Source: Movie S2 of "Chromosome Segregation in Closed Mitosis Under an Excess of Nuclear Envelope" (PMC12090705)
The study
Budding yeast divides its nucleus without dismantling the nuclear envelope. The authors deplete Nem1, a phosphatase subunit that restrains nuclear envelope membrane synthesis, using an auxin degron (nem1-aid* with OsTIR1, plus the auxin IAA), and study nuclear shape and chromosome segregation.

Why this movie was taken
To follow one live Nem1-depleted cell over time. Panels, left to right: T-PMT (transmitted light), Hta2-mCherry (red, chromatin), TetR-YFP (green; the bright spot marks the telomere of the right arm of chromosome XII, with fainter signal in the nucleoplasm), Net1-eCFP (cyan, ribosomal DNA/nucleolus), and Merge. Cells stuck to concanavalin A-coated glass in synthetic complete medium were filmed by Airyscan super-resolution confocal microscopy, typically one focal plane every 5 min; the printed clock runs from 0 to 120 min. The scale bar length is not stated, nor is the meaning of the white marks in the last Merge frame.

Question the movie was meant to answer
How do the chromatin, the ribosomal DNA and the chromosome XII telomere change in shape, position and number over time in a cell lacking Nem1?

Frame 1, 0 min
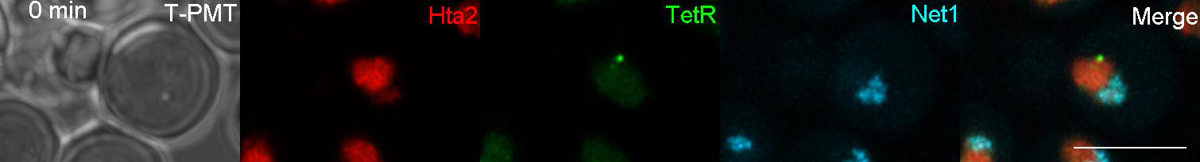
This budding yeast cell keeps its genome inside a nuclear envelope that stays closed throughout mitosis, so the spindle must pull the chromosomes apart within an intact membrane. Nem1, with Spo7, normally activates the lipin Pah1, which diverts phosphatidic acid away from phospholipid synthesis. Without Nem1, other work shows that envelope membrane overgrows, often as a flare beside the nucleolus (PMC10298490). The film asks what happens to chromatin under that excess, especially chromosome XII, whose right arm carries the long rDNA array between the centromere and the tagged telomere, and so normally separates last.

At 0 min the cell has a single undivided nucleus. The small cell pressed against it, less than half its diameter and without nuclear signal, is probably its bud, partly out of focus, which would put the cell in S phase or G2. Hta2 marks one compact chromatin mass with a small extension toward the nucleolus. Net1 shows the rDNA as a clumpy cluster on one flank, not yet stretched or split. Nucleoplasmic TetR fills an oval reaching into this nucleolar side, so no long flare is evident. One bright telomere spot sits at the nuclear edge, away from the rDNA, as expected for a perinuclear telomere. A much weaker spot beside it could be a replicated sister lying partly out of plane, but one frame cannot show that.

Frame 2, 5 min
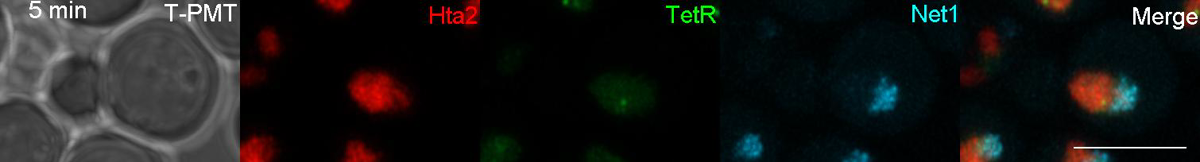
The nucleus is still undivided, but its contents have rearranged. The main Hta2 mass is broader, and its dim extension has become a thin band curving over the nucleolar side, separated from the main mass by a chromatin-poor gap. Net1 keeps the rDNA in one clumpy cluster against that flank, neither stretched nor split, so the band probably reflects chromatin lying around the nucleolus rather than anaphase pulling.

The telomere focus has changed most: the bright spot at the nuclear edge is gone, and a dimmer one lies on the other side of the chromatin mass, nearer the rDNA. Yeast telomeres can move this far in five minutes, and the nucleolus has also swung slightly, so the nucleus may have rotated. Neighbouring nuclei have newly appeared, though, so cells or focus shifted, and the original focus may simply have left the plane. One visible spot therefore cannot settle whether the sister telomeres are still together. Nucleoplasmic TetR remains a compact oval, with no clear flare.

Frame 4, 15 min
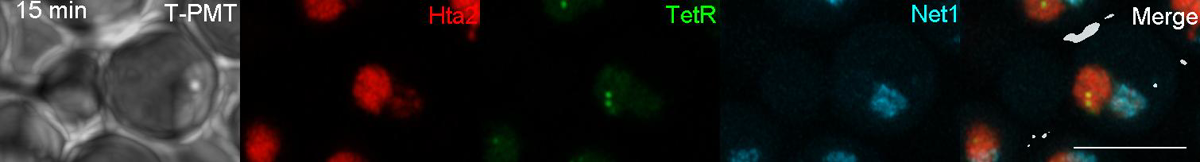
The tagged chromosome XII telomere now resolves as two bright TetR spots, so its sister copies have probably replicated and lost tight local pairing. This is not yet segregation: at 10 min one bright and two weaker spots lay along the nuclear edge near the rDNA, and by 15 min two equally bright spots lie within the main Hta2 mass, with a weak third beside them. Such shuffling suggests thermal motion or local loss of cohesion rather than steady spindle pulling. The weak extra spot could be a stretched tag array or an extra chromosome copy, so the spots cannot simply be counted as sisters.

The nucleus is becoming bilobed because the rDNA is protruding from it, probably as the cell passes into G2/M. The main chromatin has rounded up, while a dim, speckled Hta2 lobe occupies the same place as Net1, so this Hta2 is probably the rDNA chromatin itself with its flanks. Nucleoplasmic TetR extends faintly into the lobe, so the two probably share one envelope. Net1 is looser but remains a single cluster. Excess membrane made without Nem1 could give the protrusion room, though rDNA protrusions also form with Nem1 when mitosis is held up (PMC9375157).

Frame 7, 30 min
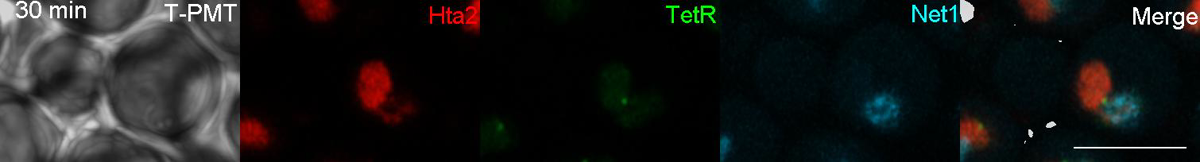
The nucleus holds its two-part shape without beginning to divide, which favours a lasting rDNA protrusion over the early stretch of anaphase. At 20–25 min nucleoplasmic TetR in the nucleolar lobe reaches about three quarters of its level in the main lobe, and the two stay broadly joined, as expected if one envelope encloses both. Hta2 remains dense in the main lobe.

By 30 min the rDNA is opening into a loop. Net1 spreads raggedly toward the main chromatin at 25 min, then becomes a beaded ring, and the faint Hta2 of the lobe leaves the same dark centre. The Hta2 ring is therefore probably the rDNA fibre and its flanking chromatin, not bulk chromatin wrapped around a nucleolus. In nocodazole-arrested cells such loops depend on membrane synthesis and bend around the vacuole (PMC9375157), so excess membrane made without Nem1 may favour one here. The envelope and vacuole are unlabelled.

The telomere tags cluster as three close foci at the main lobe's edge, next to the rDNA, by 20 min. They vanish at 25 min, and one focus reappears at the junction between lobes at 30 min. The other copies are probably out of plane or unresolved; re-pairing cannot be inferred.

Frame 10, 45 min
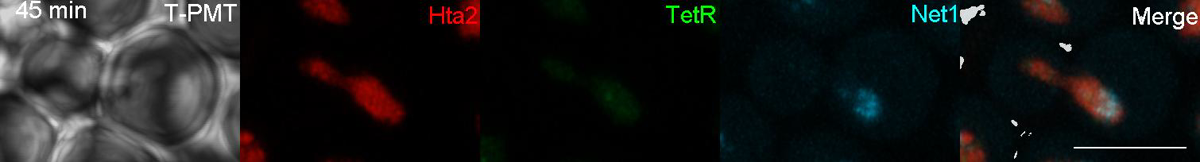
The nucleus has probably entered anaphase, abruptly between 40 and 45 min. Hta2 and nucleoplasmic TetR now run from the mother through a constriction into its bud, which has grown to about two thirds of the mother's diameter. The chromatin bridging both cells and the shared TetR fit spindle elongation within one closed envelope, although the spindle is unlabelled and a brief nuclear excursion into the bud remains possible.

Until 40 min the rDNA stays arched out of the nucleus as a loop. At 35–40 min Net1 and Hta2 form rings with the same dark centre, while TetR dims there less. By 45 min this loop is gone: dense chromatin overlaps the rDNA, so the protrusion has probably collapsed into the elongating nucleus, perhaps supplying membrane.

The rDNA lags. Net1 gathers in the mother with only a faint tail toward the neck. A telomere focus, last seen at the main lobe's edge at 35 min and lost at 40 min, reappears weakly in the mother lobe; none is clear in the bud, as expected if chromosome XII's distal arm separates late, though one plane could miss a sister.

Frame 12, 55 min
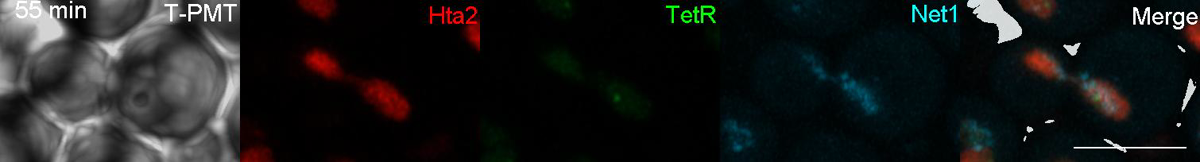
The cell is now clearly in anaphase, with the rDNA following the bulk chromatin. By 50 min Hta2 fills a larger, denser lobe in the bud, and by 55 min the bridge at the neck has thinned. This lasting redistribution makes a brief nuclear excursion unlikely. Nucleoplasmic TetR stays in both lobes, consistent with a still-closed envelope.

Net1 remains mostly in the mother at 50 min, with a faint tail toward the neck. By 55 min it forms a beaded thread through the neck and along the bud lobe. One set of sister rDNA is therefore probably being drawn out behind its centromere. In other work this requires condensin, topoisomerase II and Cdc14. The stretch shows that rDNA can enter the bud without Nem1, but not that its sisters have separated.

One telomere focus brightens in the mother, moving from the chromatin edge at 50 min to a more interior position, while none is visible in the bud. Both distal sisters may still be in the mother, or one may be out of plane.

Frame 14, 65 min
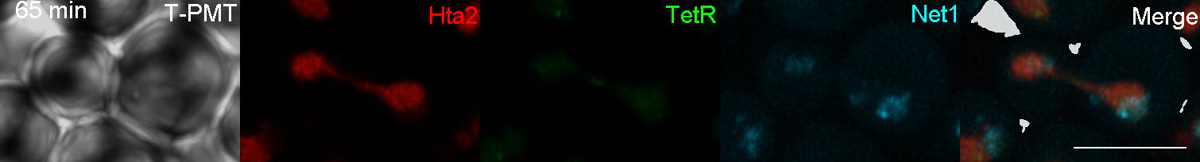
The rDNA has now visibly split between mother and bud, with the distal arm of chromosome XII trailing behind. Between 55 and 60 min, the Net1 thread through the neck resolves into two clusters, one on the neck-facing side of the bud chromatin and the other in the mother. By 65 min the mother's cluster has compacted beside the chromatin, so a separate nucleolar domain is probably re-forming. Nem1 loss therefore has not blocked bulk rDNA segregation here, although a small Net1 patch, poor in Hta2, lies apart in the mother near the neck.

Two well-separated telomere foci lie in the mother at 60 min, one nearest the neck, so the distal sisters have probably come apart but are still on the same side. At 65 min the signal is on the bridge near the neck as one elongated focus, probably two barely resolved spots, and none is clear in the mother lobe. Both sisters may therefore now lie in the bridge, rather than one being drawn budward.

The chromatin masses move farther apart and round up while a long Hta2 strand still joins them, consistent with late anaphase. That strand probably includes trailing chromosome arms, so separation is incomplete.

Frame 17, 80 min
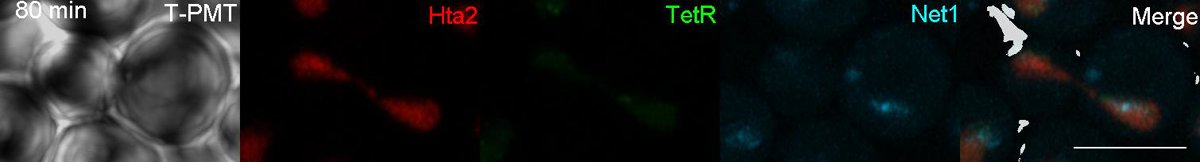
The cell remains in late anaphase, about 35 minutes after chromatin entered the bud, with chromosome XII's distal arm still lagging. At 70 min one telomere focus lies on the bridge and another at the neck-facing edge of the mother chromatin. At 75 min two foci sit close together on the mother's side of the bridge, and by 80 min one elongated focus remains at the lobe's tip. The sister tags are thus resolvable, yet neither clearly reaches the bud. By 80 min the Hta2 bridge is thin and beaded but still measurable.

At 70 min the mother's chromatin roughly doubles its area in the plane, as a broad triangle, and is back to its former size five minutes later. Matching TetR suggests that the nucleus itself deformed, perhaps using slack membrane, or that the plane briefly caught a flattened lobe. The mass then tapers toward the neck, consistent with tension.

Mother Net1 fans out, then gathers into a streak within chromatin. Bud Net1 stays visible at 70 and 75 min and weakens at 80 min, probably through focus, so both cells still appear to hold rDNA. The Net1-channel patch touches the base of the bridge at 70–75 min but sits apart from Hta2 and TetR by 80 min, so it may be shed nucleolar material or autofluorescence.

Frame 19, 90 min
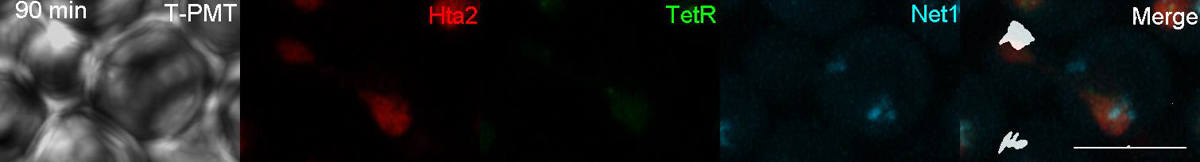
The nucleus is still in late anaphase, with trailing chromatin thinning between the two masses. By 85 min the bud's Hta2 mass has changed from a stretched lobe to a compact, rounded one, and the bridge falls to near background, which could mean that many arms have retracted. At 90 min a strand is again measurable across the neck, so the bridge had more likely thinned or left the plane than resolved. The mother mass stays tapered toward the neck.

One telomere focus remains at the tip of that taper at both times, with none clearly visible in the bud. Chromosome XII's distal arm may still be held there by residual linkage, but one focus could be one sister or an unresolved pair.

Net1 is clear again within bud chromatin at 85 min, strengthening the case that rDNA reached the bud; its loss at 90 min, as the bud's other signals dim, probably reflects focus drift. Mother rDNA gathers into clumps toward one side of the chromatin, perhaps re-forming a nucleolus. The separate Net1-channel patch persists without Hta2 or clear TetR, so it is not evidently chromosomal rDNA.

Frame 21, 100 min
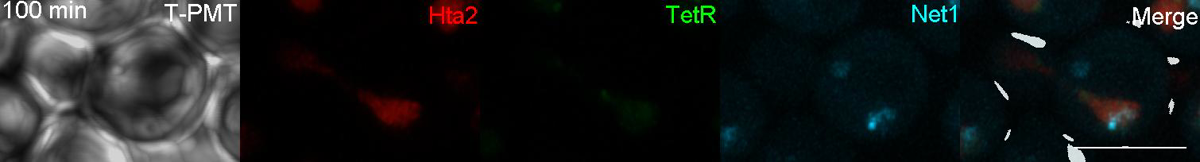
The nucleus is still joined across the neck about 55 minutes after chromatin entered the bud. At 95 min a bead of Hta2 lies on the bridge just beyond the mother's chromatin. By 100 min the mother mass tapers toward the neck again, and the bud's chromatin, compact at 90 min, trails a strand back toward it. Both ends probably remain tethered by unresolved arms, although the dim bud is partly out of focus and the bridge may simply have re-entered the plane.

Chromosome XII's distal arm is a likely part of that tether. A telomere focus stays at the mother's tapered tip, and a fainter TetR spot near the neck at 95 min, gone by 100 min, could be its sister.

The mother's Net1 gathers into a curved band with one bright spot at the chromatin edge, so its rDNA is probably compacting while the bridge persists.

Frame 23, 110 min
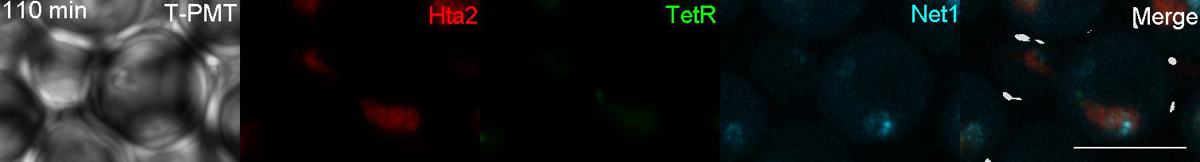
The mother's chromatin briefly shortens, and the tagged chromosome XII telomere stays on its neck side. At 105 min the tapered Hta2 mass is rounder, and by 110 min it is as long as before, as a band without its long taper. Most of the shortening comes from the end away from the neck, while the neck-side edge shifts little, so this is not clear recoil of a released bridge; the mass may have turned within the plane. The telomere focus lies just outside the dense chromatin at 110 min, so the distal arm probably remains extended, either by residual linkage to its sister or by anchoring at the nuclear edge.

The bud's Hta2 nearly disappears at 105 min and returns as a compact mass at 110 min, still trailing a tail toward the neck. No bridge rises above background between the two masses at either time, but fluorescence has fallen and a thin strand could be too faint or out of plane, so full separation remains unproven.

The mother's rDNA loosens, then gathers into a compact Net1 cluster at the chromatin edge away from the neck, consistent with a nucleolus re-forming. Faint Net1 beside the bud chromatin supports rDNA inheritance there. No second telomere focus is clear in the bud.

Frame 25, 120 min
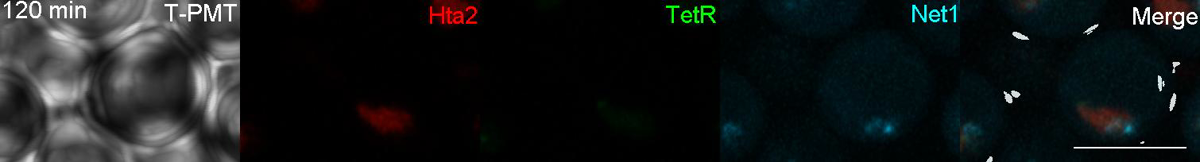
The mother's chromatin has not settled into a round interphase-like mass about 75 minutes after chromatin entered the bud. By 115 min Hta2 again tapers toward the neck, with a weak telomere focus at its tip, and by 120 min the taper is slightly blunter with the focus still there. The distal arm of chromosome XII may still be tethered to its sister, but perinuclear anchoring would also hold it there.

The bud's Hta2 dims at 115 min and vanishes by 120 min, probably because its chromatin has left the plane, while the signal also fades across neighbouring nuclei. The film therefore ends without showing whether the bridge resolved or a telomere copy reached the bud.

The mother's Net1 opens from one compact cluster into a few adjoining clumps along the chromatin edge, consistent with a still-rearranging nucleolus. The separate Net1-channel patch fades along with a nearby rounded body in transmitted light, so it may be autofluorescence of a vacuole or other body, or nucleolar material shed from the nucleus, rather than chromosomal rDNA.

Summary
Budding yeast segregates chromosomes inside an intact nuclear envelope, so the spindle must stretch one nucleus through the bud neck. Without Nem1, Pah1 is less active and, in other work, envelope membrane accumulates, often beside the nucleolus (PMC10298490). From 0 to 40 min this budded cell kept one nucleus while its bud grew. From 15 min the nucleus was bilobed: dense Hta2 chromatin filled one lobe, and Net1-marked rDNA occupied the other, opening by 30–40 min into a loop that faint Hta2 also outlined and nucleoplasmic TetR surrounded. Between 40 and 45 min, chromatin entered the bud and the loop disappeared, probably collapsing into the elongating nucleus. The rDNA followed as a beaded thread by 55 min and as separate mother and bud clusters by 60–65 min. The telomere tags were resolved in the mother at 60 min, but stayed there or on the bridge. The bud chromatin compacted by 85 min, yet a faint strand crossed the neck until at least 100 min. Afterwards no bridge rose above background, but fading and focus drift mean completion was not shown.

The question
The movie answers partly. Chromatin goes from one mass (0 min) to a bilobed nucleus (15–40 min), then two masses joined by a bridge (65 min); the mother's remains irregular at 120 min. The rDNA goes from one cluster to a protruding loop (30–40 min), a stretched thread (55 min), then one cluster per cell (60–65 min), with bud Net1 still visible at 70–75 and 85 min. The telomere tag appears as one bright focus (0 min), two or three (10–20 min), then two in the mother at 60 min, a probable doublet on the bridge at 65 min, two on the bridge or the mother's side at 70–75 min, and usually one at the mother's neck-facing tip later (85–120 min). None is clearly seen in the bud. One plane, focus drift and fading make spot counts unreliable, and one cell without a Nem1-positive control cannot show that Nem1 loss is the cause.

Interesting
1. Chromatin still bridged the neck about 55 minutes after entering the bud, with chromosome XII's distal arms trailing although the telomere tags were resolved at 60 min. This is probably long for yeast anaphase, but no control was filmed here. In other work, chromosome XII's right arm forms anaphase bridges when Cdc14 fails to bring condensin and topoisomerase II to the rDNA (PMC4723626). Unresolved arms, a nucleus too slack to pull them out, a checkpoint delay or light damage could explain it. Test: z-stacks with a spindle marker, matched Nem1-positive and low-light controls, and forced topoisomerase II or condensin activity.

2. An rDNA loop formed and vanished within a normal division. In arrested cells the horseshoe loop needs membrane synthesis and a functional vacuole, and was reported to require absence of microtubules (PMC9375157). Excess membrane might lower that requirement, and the lobe might then act as a reservoir for elongation. This is speculative, because the envelope, vacuole and spindle are unlabelled. Test: film membrane, vacuole and tubulin markers in 3D, with and without Nem1, and measure surface area through anaphase.

3. A Net1-positive patch without Hta2 lay near the neck in the mother, touching the bridge base at 70–75 min and apart from it by 80 min. The other filmed Nem1-depleted cell (Movie S1) shows a similar patch. It could be nucleolar material left behind or shed, or autofluorescence. Confidence is low. Test: image an untagged strain in the same channel, and add a second nucleolar protein, an rDNA tag and a vacuole dye.

